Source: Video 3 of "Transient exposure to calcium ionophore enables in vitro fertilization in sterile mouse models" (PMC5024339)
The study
The authors take sperm from the cauda epididymis of knockout mice lacking one of several proteins used in sperm signalling, expose some samples to the calcium ionophore A23187 for 10 min, wash it out, and then examine sperm movement and fertilization in vitro.

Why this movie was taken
It is the untreated sample for Slo3 knockout sperm, which lack the sperm-specific potassium channel SLO3 (C57BL/6J background). It is paired with a movie of ionophore-treated Slo3 knockout sperm. Methods describe control sperm as given DMSO only, washed, and incubated in capacitating TYH medium for a further 1 h 20 min; the exact time of filming is not stated. It is a single greyscale transmitted-light view with no fluorescent marker, through a 20x objective on an inverted microscope, with sperm in a 100 µm deep chamber at 37 °C. Methods state 15 s recordings; frame interval and playback speed are not stated, and there is no scale bar or clock.

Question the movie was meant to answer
How do Slo3 knockout sperm move, if at all, without ionophore treatment, and what is the pattern of any movement?

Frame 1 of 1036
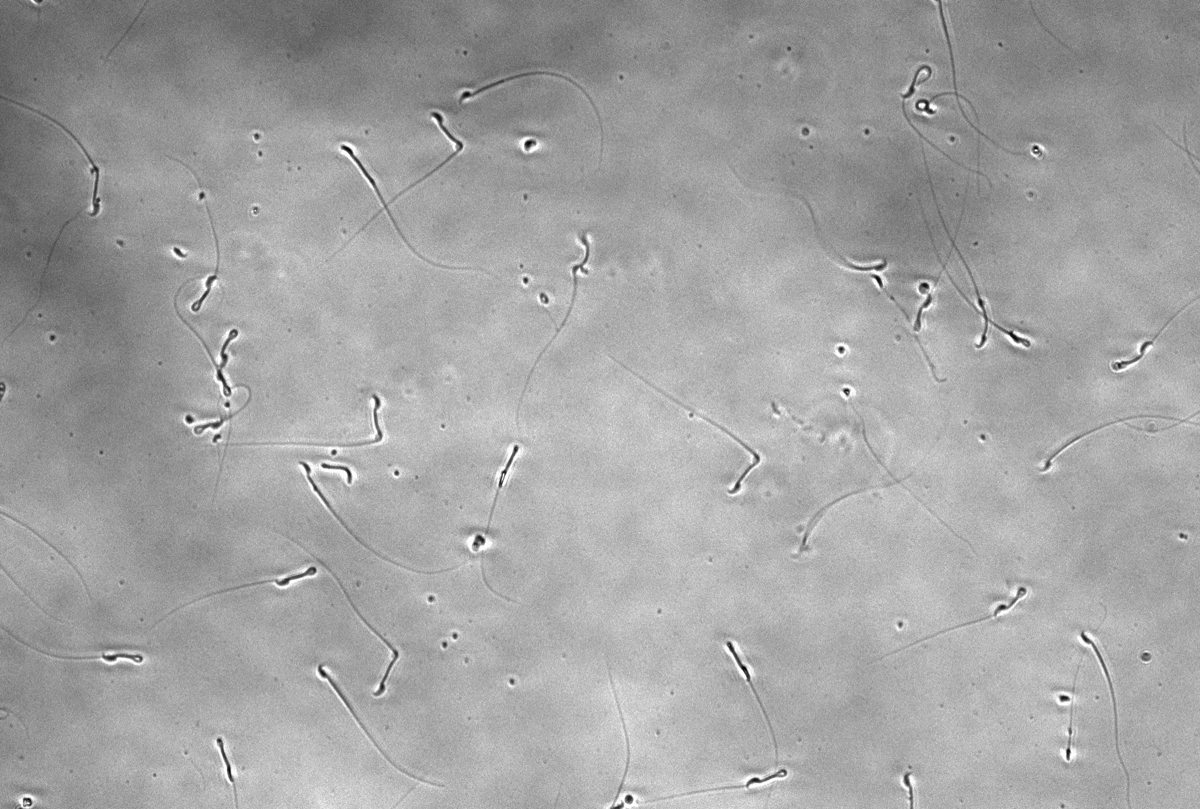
These are mouse sperm from the cauda epididymis, each with a hooked head, a mitochondria-packed midpiece and a long, thin principal piece. Dynein motors slide the axonemal microtubules to bend the tail. In normal sperm, bicarbonate-driven cAMP/PKA signalling powers the beat during capacitation, while SLO3 lets K+ leave and hyperpolarizes the membrane. That supports Ca2+ entry through CatSper in the principal piece, and Ca2+ drives the deep, asymmetric bends of hyperactivation. K+ efflux through SLO3 also helps sperm regulate volume when they leave the hyperosmotic epididymis. Without SLO3, sperm should stay depolarized and short of Ca2+, and this DMSO control asks what beating remains without an ionophore pulse.

Flagellar shape is already abnormal in many cells. Several tails turn sharply a short distance behind the head, about where midpiece meets principal piece, and others fold back into tight hairpins with the head doubled against the tail. Other cells keep open, gently curved tails. Angulated and hairpin tails are known from Slo3-null sperm and fit failed volume regulation, in which a swollen cell folds its flagellum; that cause is inferred here. The tails are sharply resolved, but one frame cannot tell a fixed fold from a beat caught mid-stroke, so motility remains open.

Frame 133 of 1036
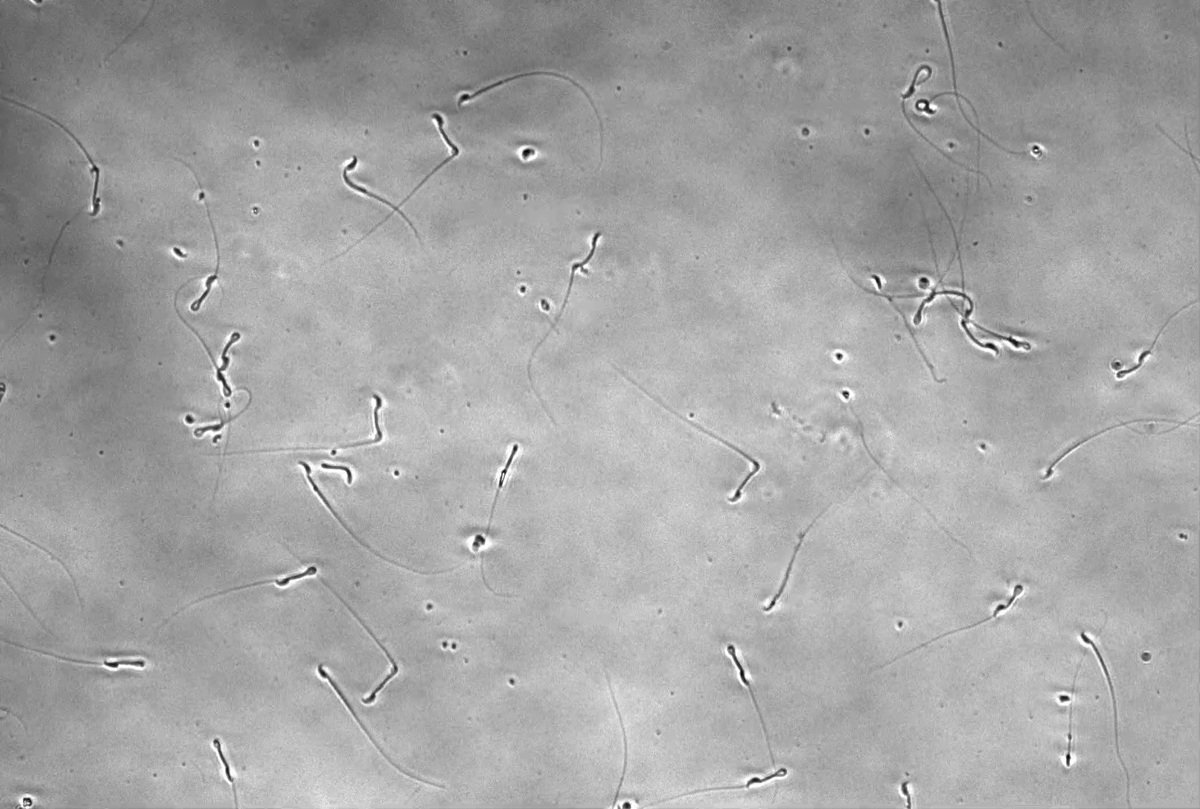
The population splits into a few swimmers and a folded majority, but dynein is working in both. Two sperm on the side with the crossed tails swim head-first while their anterior tails bend first one way, then the other, yet each advances no more than about half a body length. A third, beside an angulated neighbour, hooks its head and midpiece to the same side about every 36 frames without travelling, as if its head or tail were held by the glass. One sperm in the crossed-tail cluster swings its head in place. ATP and motors therefore still work in many Slo3-null cells.

The elbows and hairpins persist throughout, which answers the question left open earlier: they are folds, not strokes caught midway. They are not all rigid, though. The angulated neighbour and two other elbows each swing their midpieces through nearly 30 degrees, and a hairpin near the edge flexes through almost 20, whereas sperm stuck flat to the glass stay within about 4. A fold probably wastes the thrust of these small, slow beats. One swimmer reaches a deep bend close to the head, but that single shape does not establish hyperactivation.

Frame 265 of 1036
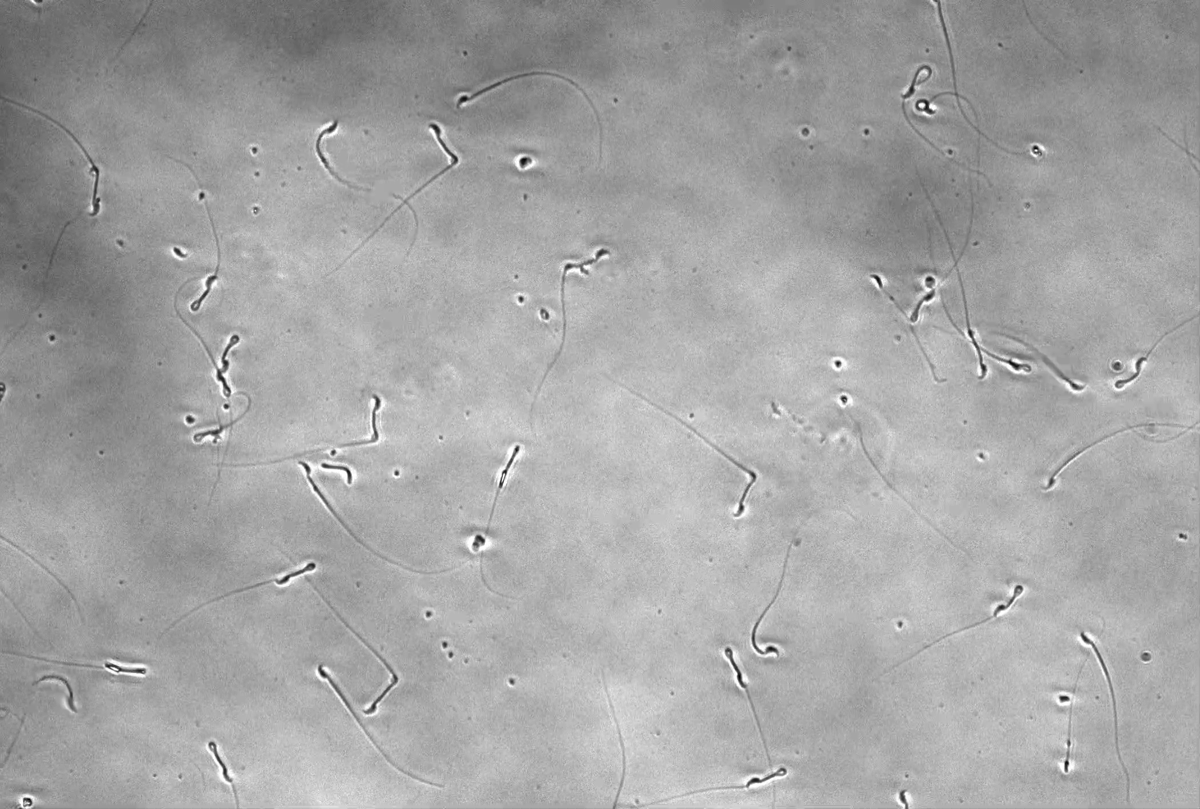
The minority of free sperm keep working, but they turn dynein-driven bending into progress very unevenly. One frees itself from the crossed-tail cluster, arching deeply behind its head, straightening and sliding past its neighbours by a sizeable part of its length. Another sperm swims in at the edge and coils into a C. By contrast, the swimmer in the open area repeatedly hooks its anterior tail and straightens it, yet creeps only slightly forward. Its hooks appear mostly on one side, so my earlier description of bending both ways fits this cell poorly. One-sided bending resembles the asymmetry that Ca2+ promotes in normal sperm, but a stiff or pre-bent midpiece could produce it too.

The rocking cell beside the angulated neighbour changes its beat. It first hooks to its usual side, then throws a deep bend to the other side, sweeping its whole tail round and edging forward by roughly a fifth of its length, so it is not firmly stuck. Folded cells keep their folds but are not all still: the angulated neighbour and another elbow swing their midpieces rhythmically through nearly 30 degrees, a hairpin near the far edge swings about 25, and an elbowed cell near mid-field swings its head sideways.

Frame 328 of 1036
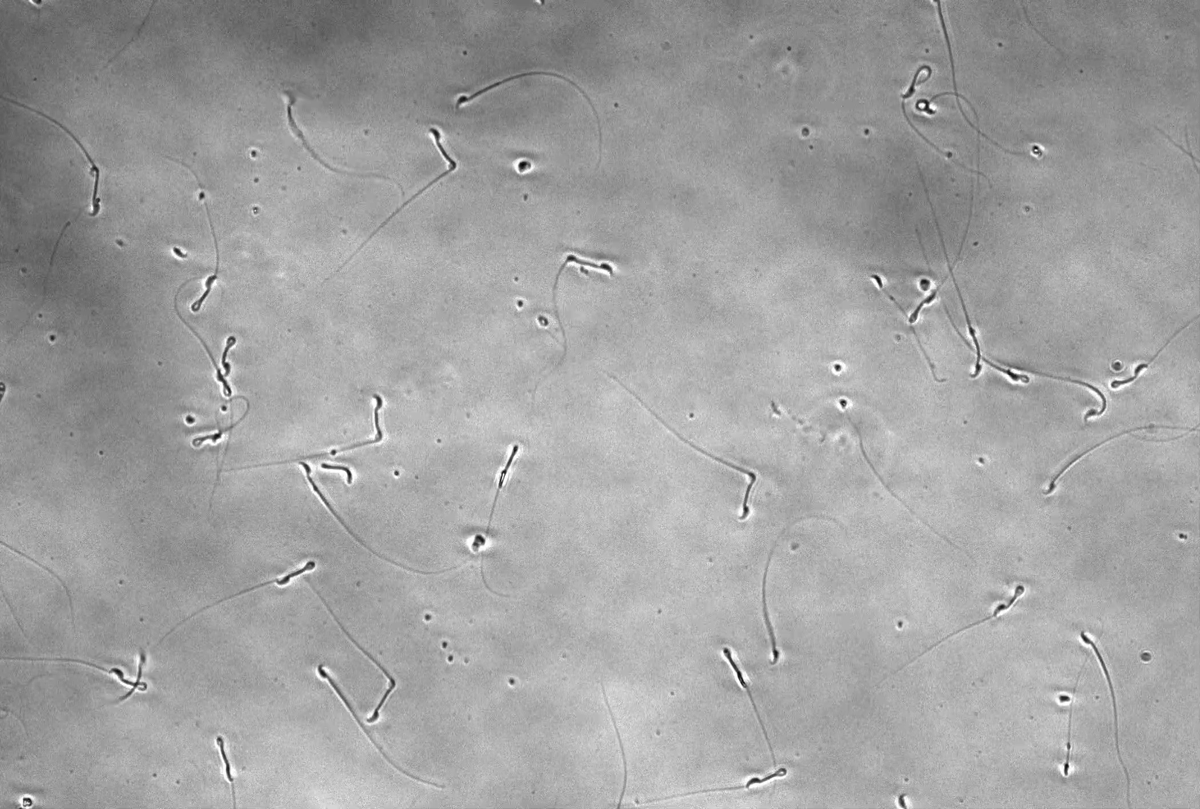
Slo3-null sperm that still beat can push against obstacles, and two of them turn the beat into steady travel. The swimmer that entered near the edge uncoils, runs into a hairpin cell, arches deeply over its tail and works across its folded head end, advancing about a third of its length. The hairpin tilts as it is struck and keeps its fold; it was already flexing before the contact, so not all of its movement need be passive.

The sperm past the crossed tails bends to both sides, more deeply on one, and gains about a fifth of its length. The free swimmer at mid-depth of the field instead hooks the same way twice, straightening in between, while its head stays in nearly the same place. Repeated one-sided hooks strengthen the case for an asymmetric beat in that cell, but do not reveal whether Ca2+ or an abnormal midpiece causes it. The rocking cell beside the angulated neighbour again bends both ways and edges forward. The flexible mid-field elbow swings its head up and back without travelling, and other elbows keep swinging their midpieces by about 20 degrees.

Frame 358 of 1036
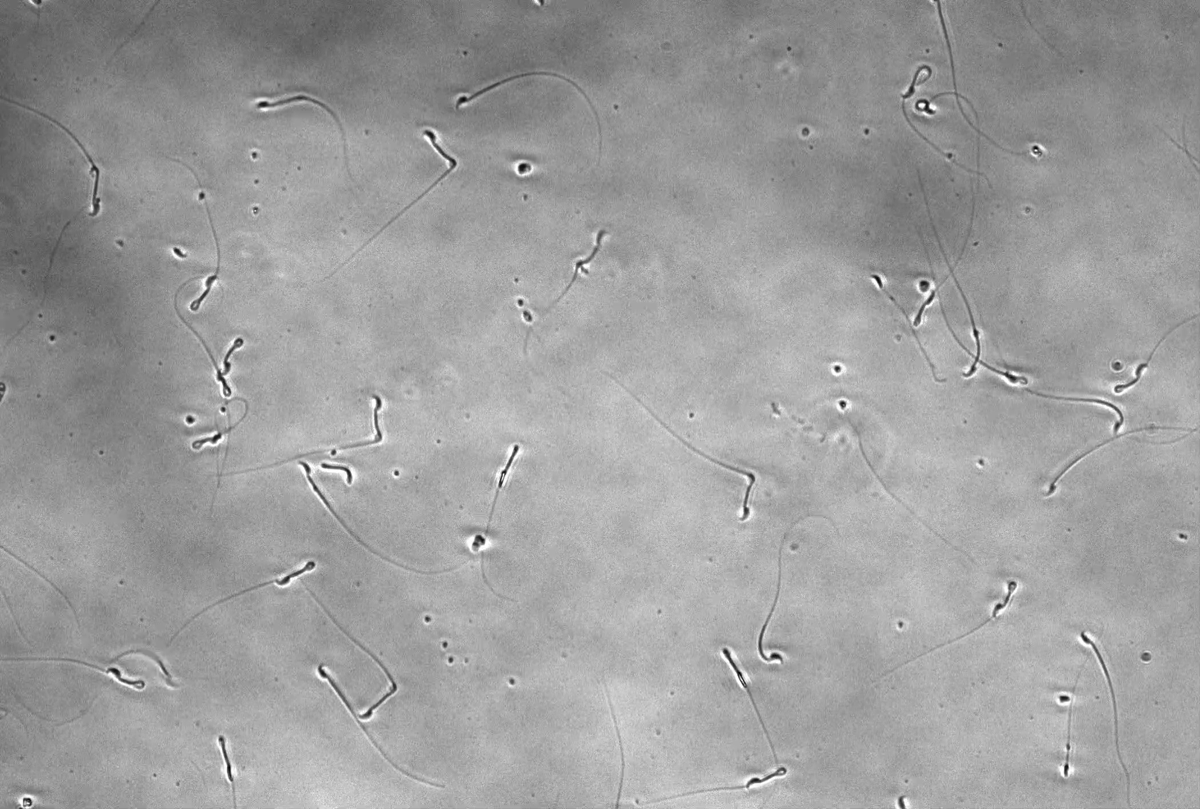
The motile Slo3-null sperm build their dynein-driven bends gradually and hold them, so most of each cycle is spent growing a hook. The rocking cell spends the interval on one continuous swing, from a nearly straight anterior tail to a deep arch. The free mid-depth swimmer straightens, then bends sharply just behind its head and deepens that hook while barely advancing. Its gradual shape change makes missed reverse strokes less likely here, favouring a largely one-sided beat, though not its cause. The swimmer past the crossed tails opens its hook quickly, then rebuilds it, completing roughly one cycle in 35 frames for a small gain. Each image is repeated for about three frames and the true recording rate is unknown, so this cannot safely be turned into beats per second.

The flexible mid-field elbow opens widely as its head swings round, so this angle is not locked, whether it moves by active bending or by yielding at a weak junction. The sperm crossing the hairpin arches its head over and inches past, while the hairpin and most other folded cells keep their folds.

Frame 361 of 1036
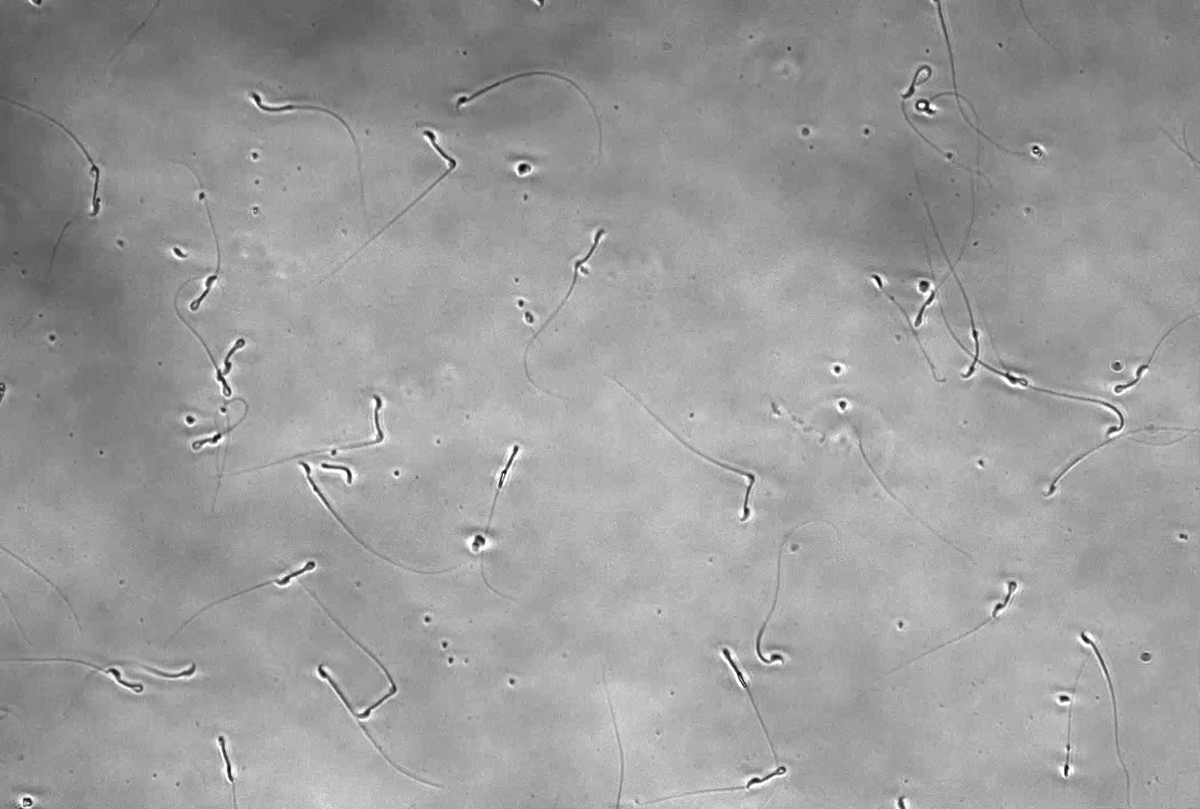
The beating Slo3-null sperm can reverse their bends, so dynein still switches between opposing sides of the axoneme in some cells. The sperm crossing the hairpin unfolds its deep arch abruptly, from one image to the next, then begins curving its anterior tail the other way as its head reaches further past the obstacle. The rocking cell beside the angulated neighbour cocks its head to the opposite side, turning its single arch into a shallow S, a sign that a new bend is starting near the head while the older one lies further along the tail. Bends that grew slowly can therefore be released quickly.

By contrast, the mid-depth swimmer holds its hook, and the one past the crossed tails keeps a deep bend, gaining almost no ground. Beats probably differ between cells, or these hooks are at a pause before reversal. The hairpin and most other folded cells keep their shape, as expected over so short a time.

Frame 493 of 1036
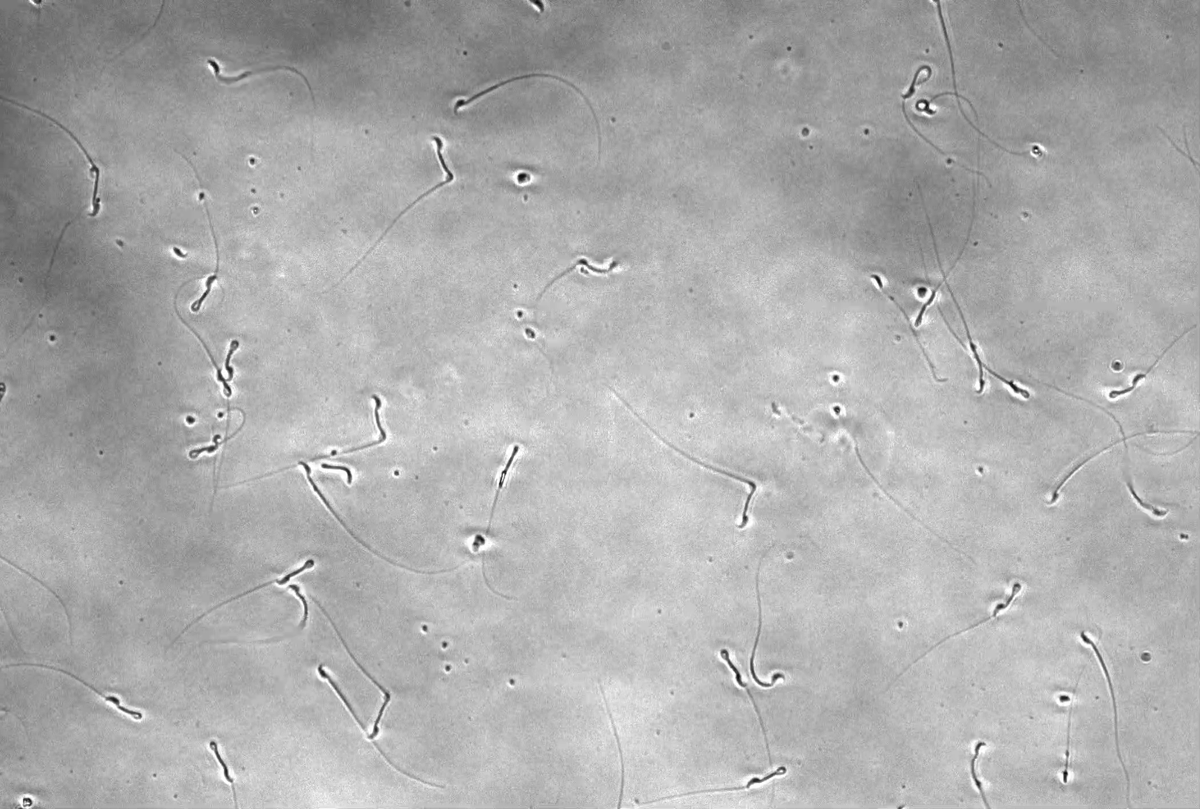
The beating Slo3-null sperm show a steady repeating rhythm, so their dynein switching is cyclic and each beat adds a small step of travel. The mid-depth swimmer hooks, straightens and hooks again toward the same side about every 45 frames, gaining little ground, which again favours a one-sided beat. The former rocking cell alternates opposing bends in a longer cycle of about 60 frames and advances by roughly a quarter of its length, so "rocking" undersells it. The swimmer past the crossed tails is quickest, at 36 to 40 frames per cycle.

Travel is better than the slow mid-depth swimmer suggests: the sperm at the hairpin clears it, covers more than half its length and reaches another folded cell, while the one past the crossed tails gains nearly half its length and crosses another tail. A new sperm enters curled, then opens. The mid-field elbow swings back and forth without progress, probably driven by its own motor. The hairpins stay folded, but the angulated neighbour and another elbow also swing their midpieces through about 25 to 30 degrees, roughly once every 80 frames. Nothing here shows whether volume or Ca2+ defects set these differences.

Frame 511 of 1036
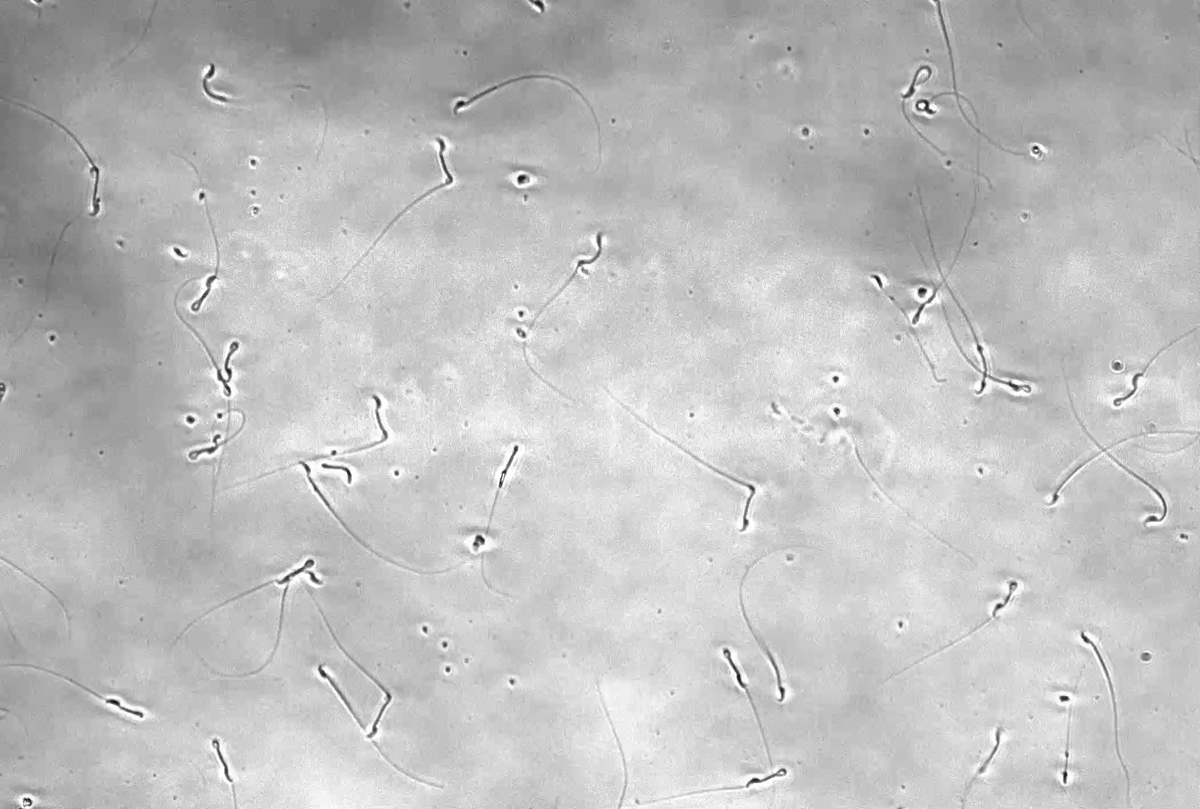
The beating Slo3-null sperm are passing bends along the tail, so dynein activity propagates from head to tip, and in several cells the next bend starts on the opposite side. The mid-depth swimmer holds its hook at first, then straightens near the head while an arc on the same side builds further down the tail. Its anterior tail blurs partway through, so it is moving fast or also shifting in depth.

The swimmer past the crossed tails swaps a shallow bend for a sharp hook on the other side, again a two-sided beat, though perhaps unequally so. The sperm at the second folded cell reverses its anterior bend too, pushing its head across that cell.

The mid-field elbow swings its head steadily while its far tail curves more, which favours its own motor over passive yielding. Most hairpins keep their folds, so wave production and folding vary from cell to cell.

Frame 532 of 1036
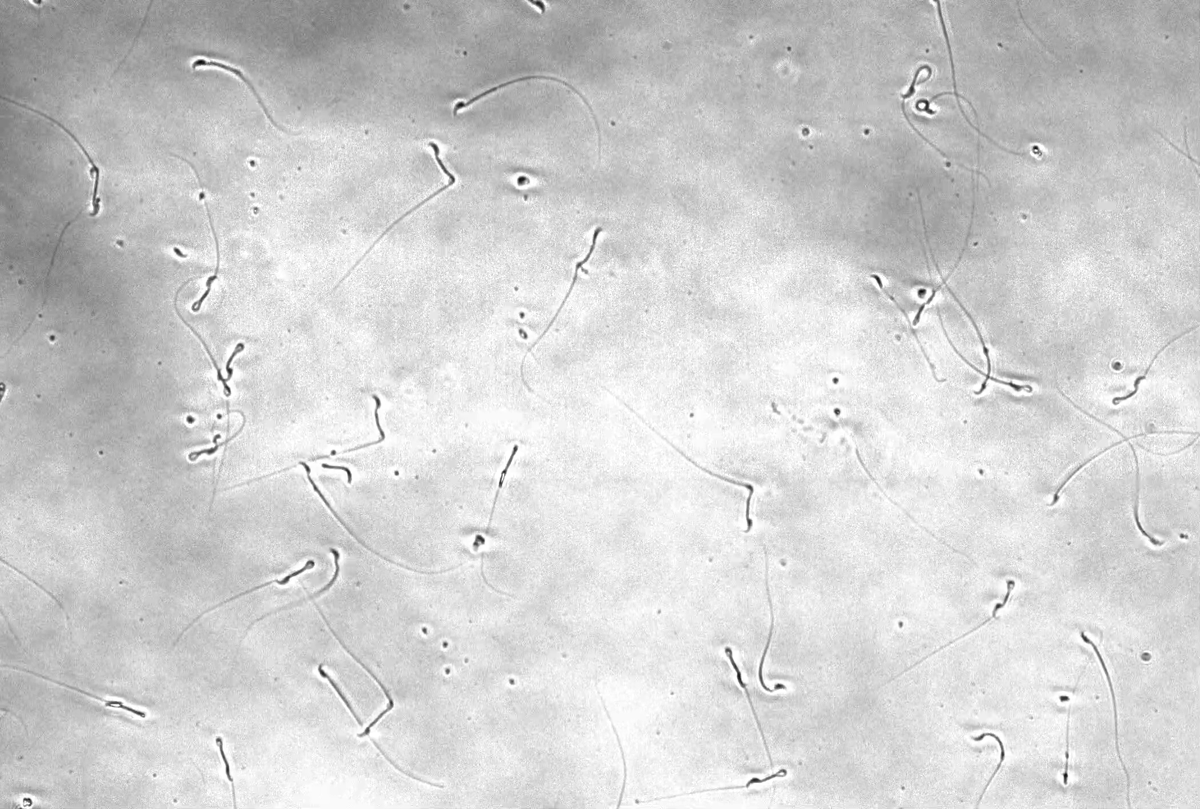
Several beating Slo3-null sperm complete an anterior bend reversal, so dynein keeps switching sides while the older bend moves tailward. The swimmer past the crossed tails shows it best: its hook deepens, then opens as that bend shifts down the tail and a shallow opposite one forms behind the head, for a small forward gain. The sperm near the top edge likewise unfolds and curves its anterior tail the other way. The interval covers roughly half of the first cell's cycle and a third of the second's.

The swimmer that carried a trailing arc rebuilds its hook on the same side with little progress, strengthening the case for asymmetry in that cell, and another near the lower edge curls from nearly straight. One sperm slides past the second folded cell and then bends its head upward, so crossing a neighbour is not trapping it. The mid-field elbow opens while its distal tail sweeps inward, consistent with active beating. Most hairpins remain folded.

